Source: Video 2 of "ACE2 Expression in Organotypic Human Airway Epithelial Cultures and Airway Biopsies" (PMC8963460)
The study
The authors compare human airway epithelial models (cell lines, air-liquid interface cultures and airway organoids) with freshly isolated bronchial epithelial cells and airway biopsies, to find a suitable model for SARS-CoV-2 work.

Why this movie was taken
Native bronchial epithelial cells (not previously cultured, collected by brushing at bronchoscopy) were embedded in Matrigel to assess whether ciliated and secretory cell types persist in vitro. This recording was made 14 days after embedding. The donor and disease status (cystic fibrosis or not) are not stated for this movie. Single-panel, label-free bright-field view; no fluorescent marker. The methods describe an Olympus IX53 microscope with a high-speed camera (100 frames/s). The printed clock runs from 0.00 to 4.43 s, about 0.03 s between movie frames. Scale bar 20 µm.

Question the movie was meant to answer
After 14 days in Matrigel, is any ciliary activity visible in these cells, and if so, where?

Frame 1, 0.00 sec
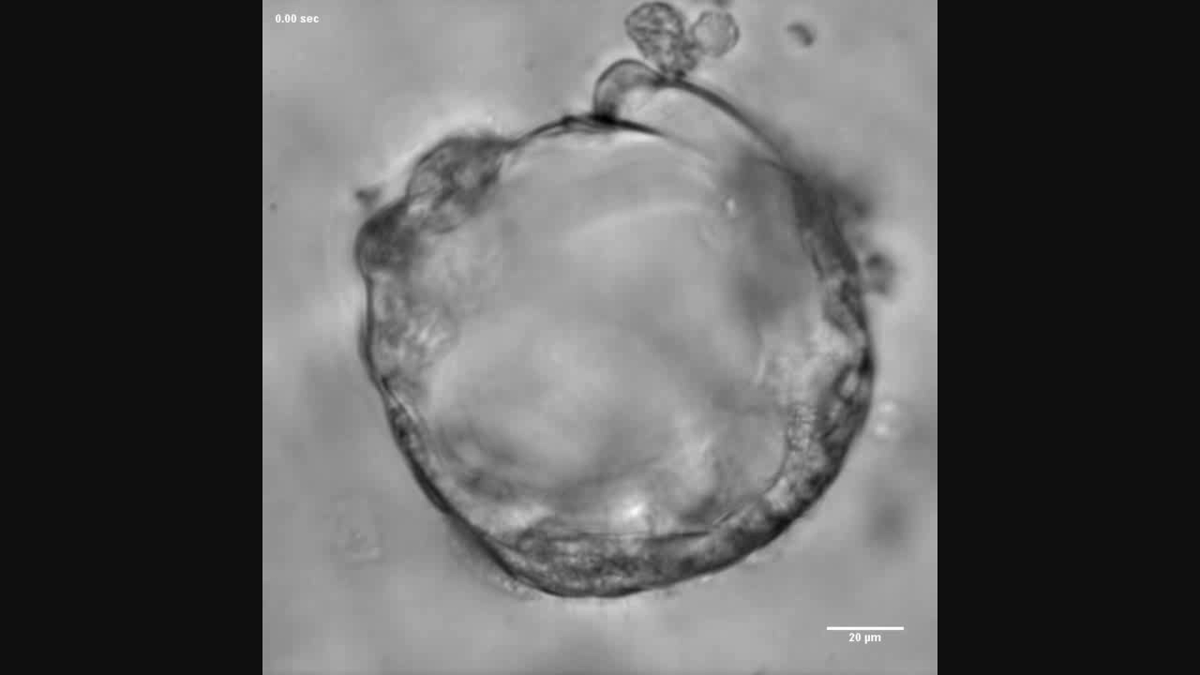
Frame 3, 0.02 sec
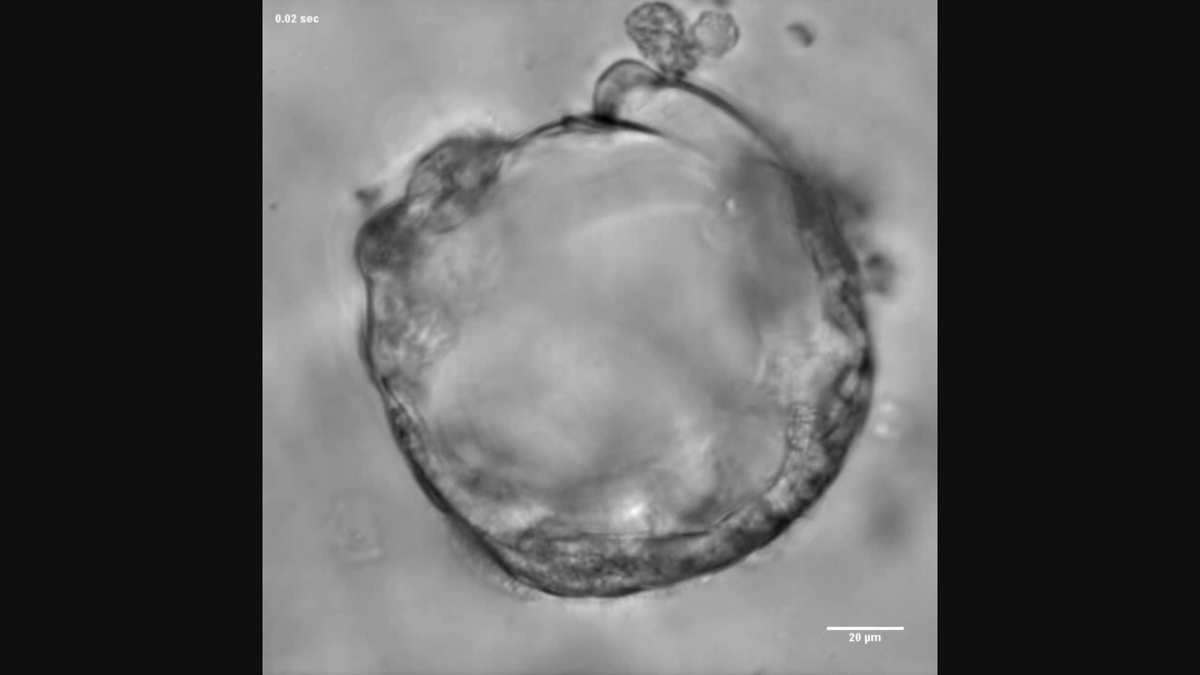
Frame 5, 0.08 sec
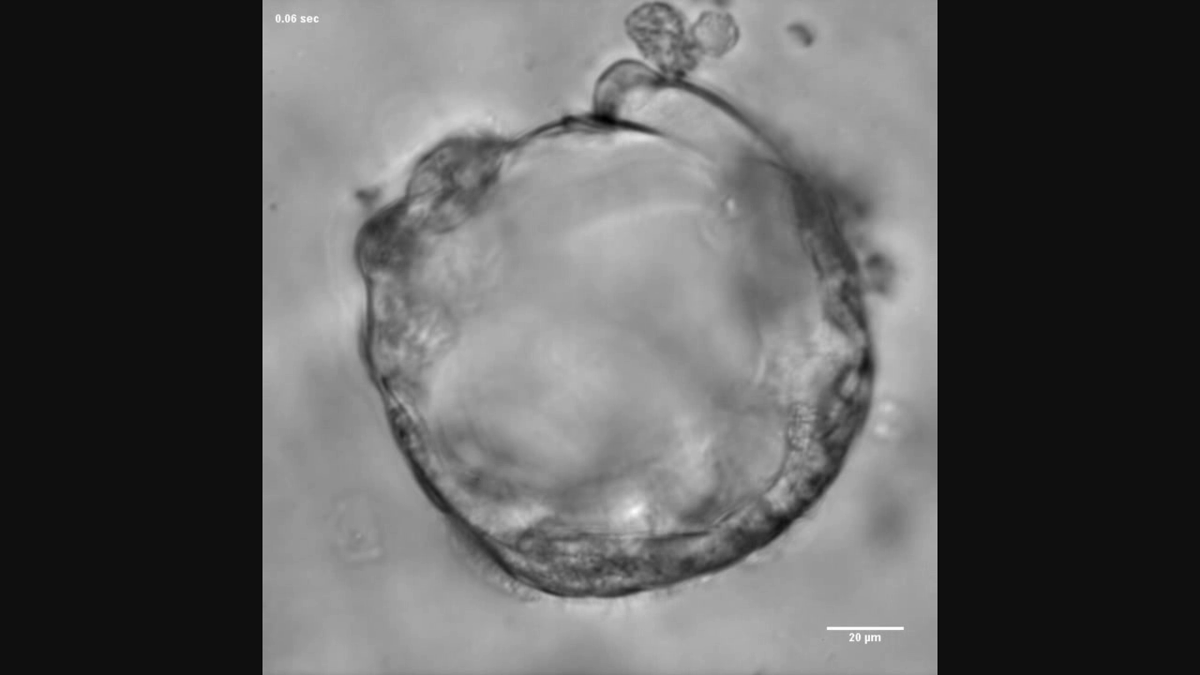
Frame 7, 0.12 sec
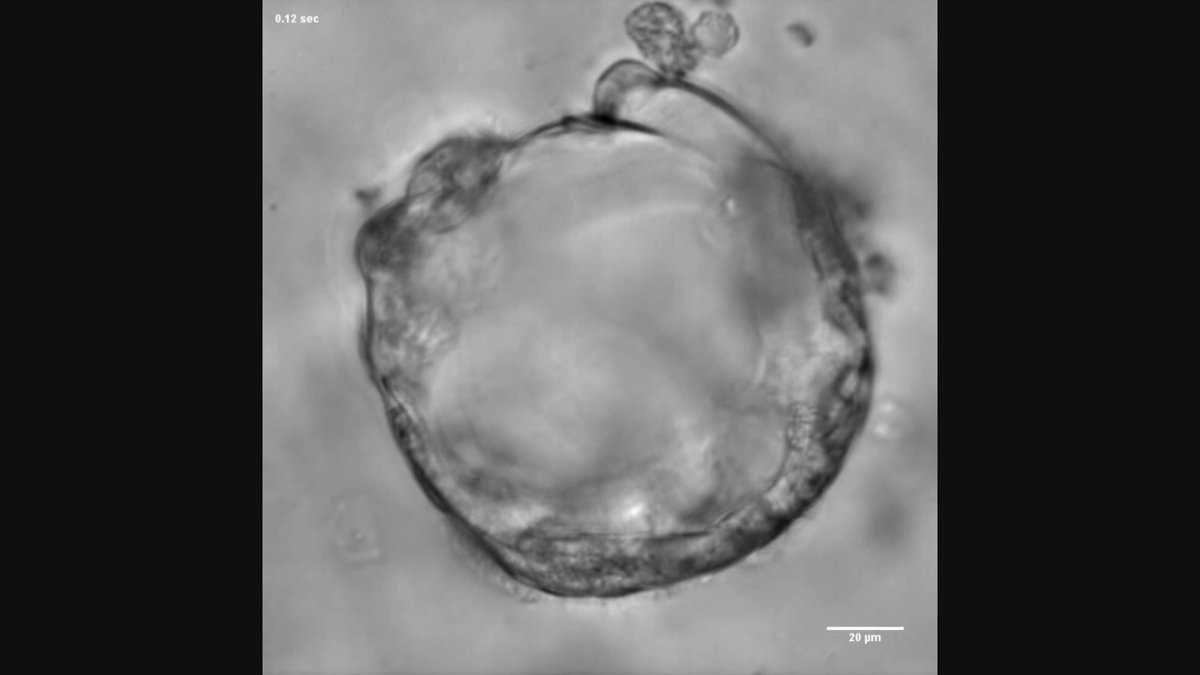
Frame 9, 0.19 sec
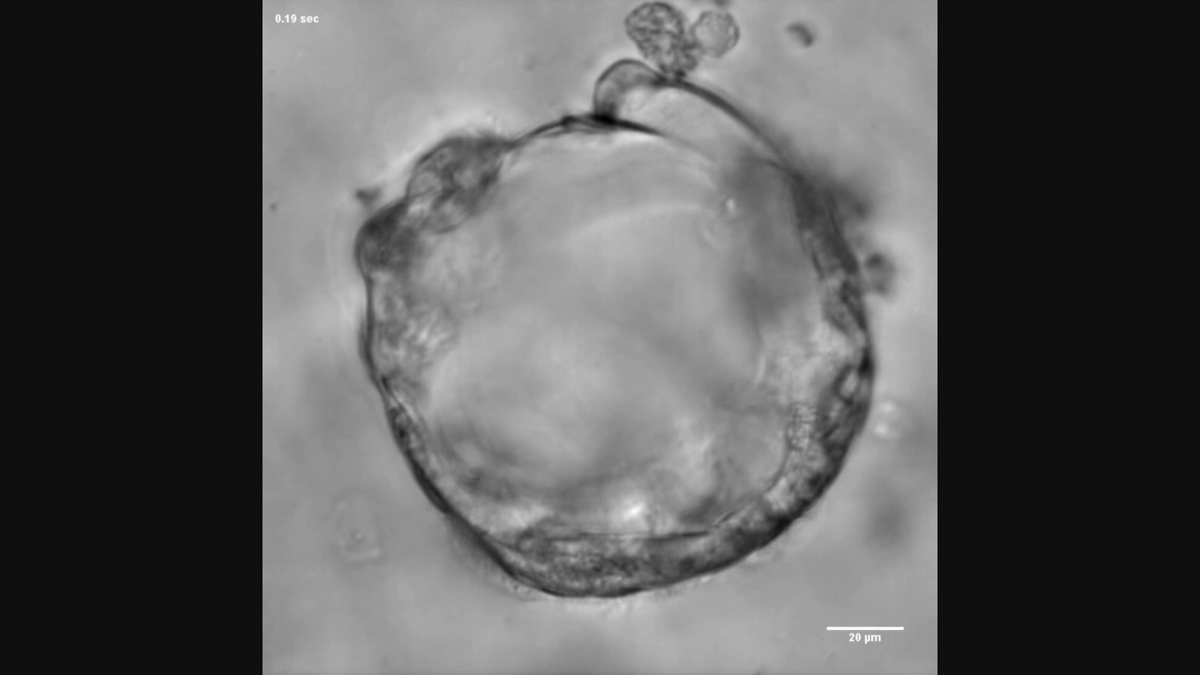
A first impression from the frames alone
Ciliated face still points outward after 14 days inside Matrigel. Seen: a short fringe keeps changing just outside the fixed cell edge. The kymograph confines this to a narrow band there, while the wall, luminal border and more distant gel stay steady. Known: airway organoids grown in Matrigel usually enclose their apical side, whereas brushed nasal sheets left free of gel can close with cilia outward. Inference: native bronchial sheets probably kept their original polarity, and two weeks of contact with laminin-rich matrix did not reverse it, at least in this patch. An outward apical face would also matter for virus work, because virus added outside could reach it without microinjection. Outward polarity is already known for brushed nasal spheroids; its persistence in gel to day 14 is the point worth a second look.

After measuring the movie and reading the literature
Cilia still beat outward after two gel weeks
In the one two-week-old cyst filmed, made from uncultured airway cells embedded in gel, two patches of cilia beat on the outer side, but outward-facing cilia in gel are already known and the authors themselves describe them in their other organoids.

What cannot be tested comes first. One native cyst was filmed at day 14. It was not followed over time, and no junction, integrin or gel stain of native cysts was found in the figures opened. Retained polarity and matrix contact are therefore inferences.

What is seen is firm. The hollow cyst, about 130 um across, came from brushed bronchial cells never cultured and kept 14 days in Matrigel. A fringe beats outside its lower wall: after removing the compression cycle, 1481 of 1482 strongly fluctuating pixels lie outside the cell edge and none in the lumen. It is strongest 1-5 um beyond the edge, with a weaker tail to about 10 um on the right, while the adjacent wall is quiet. It is rhythmic, about 3 Hz on the thin left flank and 7-8 Hz beneath the thick cells. Drift or focus change would not give two local frequencies. Position, rhythm and the authors' caption identify cilia. They occupy 6 of 36 angular bins.

No luminal beating passes threshold, but this control is modest. Video 3's luminal motion was detected at SD 2.0 against a floor of 1.1-1.5 here, and a faint 3.5 Hz bump appears in inner regions, including ones far from the fringe. Weak or out-of-plane luminal cilia remain possible.

Did native polarity survive contact with matrix? Partly supported. The one native cluster at 48 h already has cilia outside, and the authors say native cells did not grow. Retention is the simplest account. Yet around much of that cluster material moves some 20 um beyond the edge, suggesting fluid rather than tight gel. At day 14 neither pocket nor contact is visible.

The strongest evidence against a special role for native sheets is that 2 of 3 movies of organoids from cultured cells also show outward cilia. The authors call these organoids bipolar and unexpected, and suggest mechanical cues in remodelled gel.

The paper reports the day-14 beating but, in the passages read, not which side it faces in native cysts. Nearest opened work: brushed nasal sheets without gel close cilia-outward, one batch beating for 16 days. Apical-out organoids still embedded in matrix are also known, about 60% in one mixture. What remains new is a single uncultured bronchial cyst in Matrigel, outward at day 14: a modest new case of a known kind. Following single cysts with a gel label and ZO-1 would test retention and the pocket.

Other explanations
(1) Outward or bipolar polarity arising in Matrigel as in the authors' organoids, with new or rearranged cilia: 2 of 3 organoid movies show outward cilia and the text calls them bipolar. Against: native cells reportedly do not proliferate, and 1 of 1 native clusters was already outward at 48 h. About 0.3; not separable from persistence by any test available. (2) Mixed polarity with luminal cilia in other planes or too weak: none seen in this plane, faint 3.5 Hz bump unexplained. About 0.3, compatible with the main reading. (3) A separate ciliated cell stuck outside: the fringe follows the wall in two patches. About 0.07. (4) Compression, drift or focus artefact for the main fringe: excluded by locality, two frequencies and quiet neighbouring wall. Below 0.01. (5) Particles moved by flow: a standing 3 Hz stroke in the kymograph argues against. Below 0.03.

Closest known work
Nearest opened: PMC5364668: brushed nasal sheets, no gel, close in 1-5 days with the ciliated apical surface outside; one healthy batch beat for 16 days, earlier work up to 6 months. Same: native brushed sheet, cilia out, two weeks. Differs: nasal, free in medium. PMC8963460 (source, opened): same movie; outward cilia in Matrigel named only for cultured-cell organoids. PMC9089294 (opened): cites sporadic apical-out organoids still embedded in matrix and about 60% apical-out in PureCol/Matrigel (Boecking, not opened). Same: outward cilia in gel. Differs: expanded cells. PMC11714201 (opened): apical-out organoids in 5% Matrigel, expanded cells. PMC10762242 (opened): outward organoids as a hybrid gel degrades, apical-in in Matrigel. PMC7349680 (opened): expanded nasal cells in Matrigel with luminal cilia. Left as new: only one uncultured bronchial cyst in Matrigel with an outward beating face at day 14. No paper scoring this was found (searches 21, 22, 28, 29, 31-34, 38; title and abstract search of open papers only).

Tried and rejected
Keyframe pulsing was removed and the fringe remained. Luminal beating was sought by radial and angular SD: none above threshold, but weak beating is not excluded. A day-14 fluid pocket was sought and not seen. Frequencies above 15 Hz cannot be tested at 30 frames/s. Growth (about 133 um across at day 14, about 60 um at 48 h) is not claimed: different objects, and the authors report none. The Video 1 moving zone is frame-difference extent, includes defocus glow, varies from 19 to about 120 px at usable angles, and a few angles had unreliable edges.

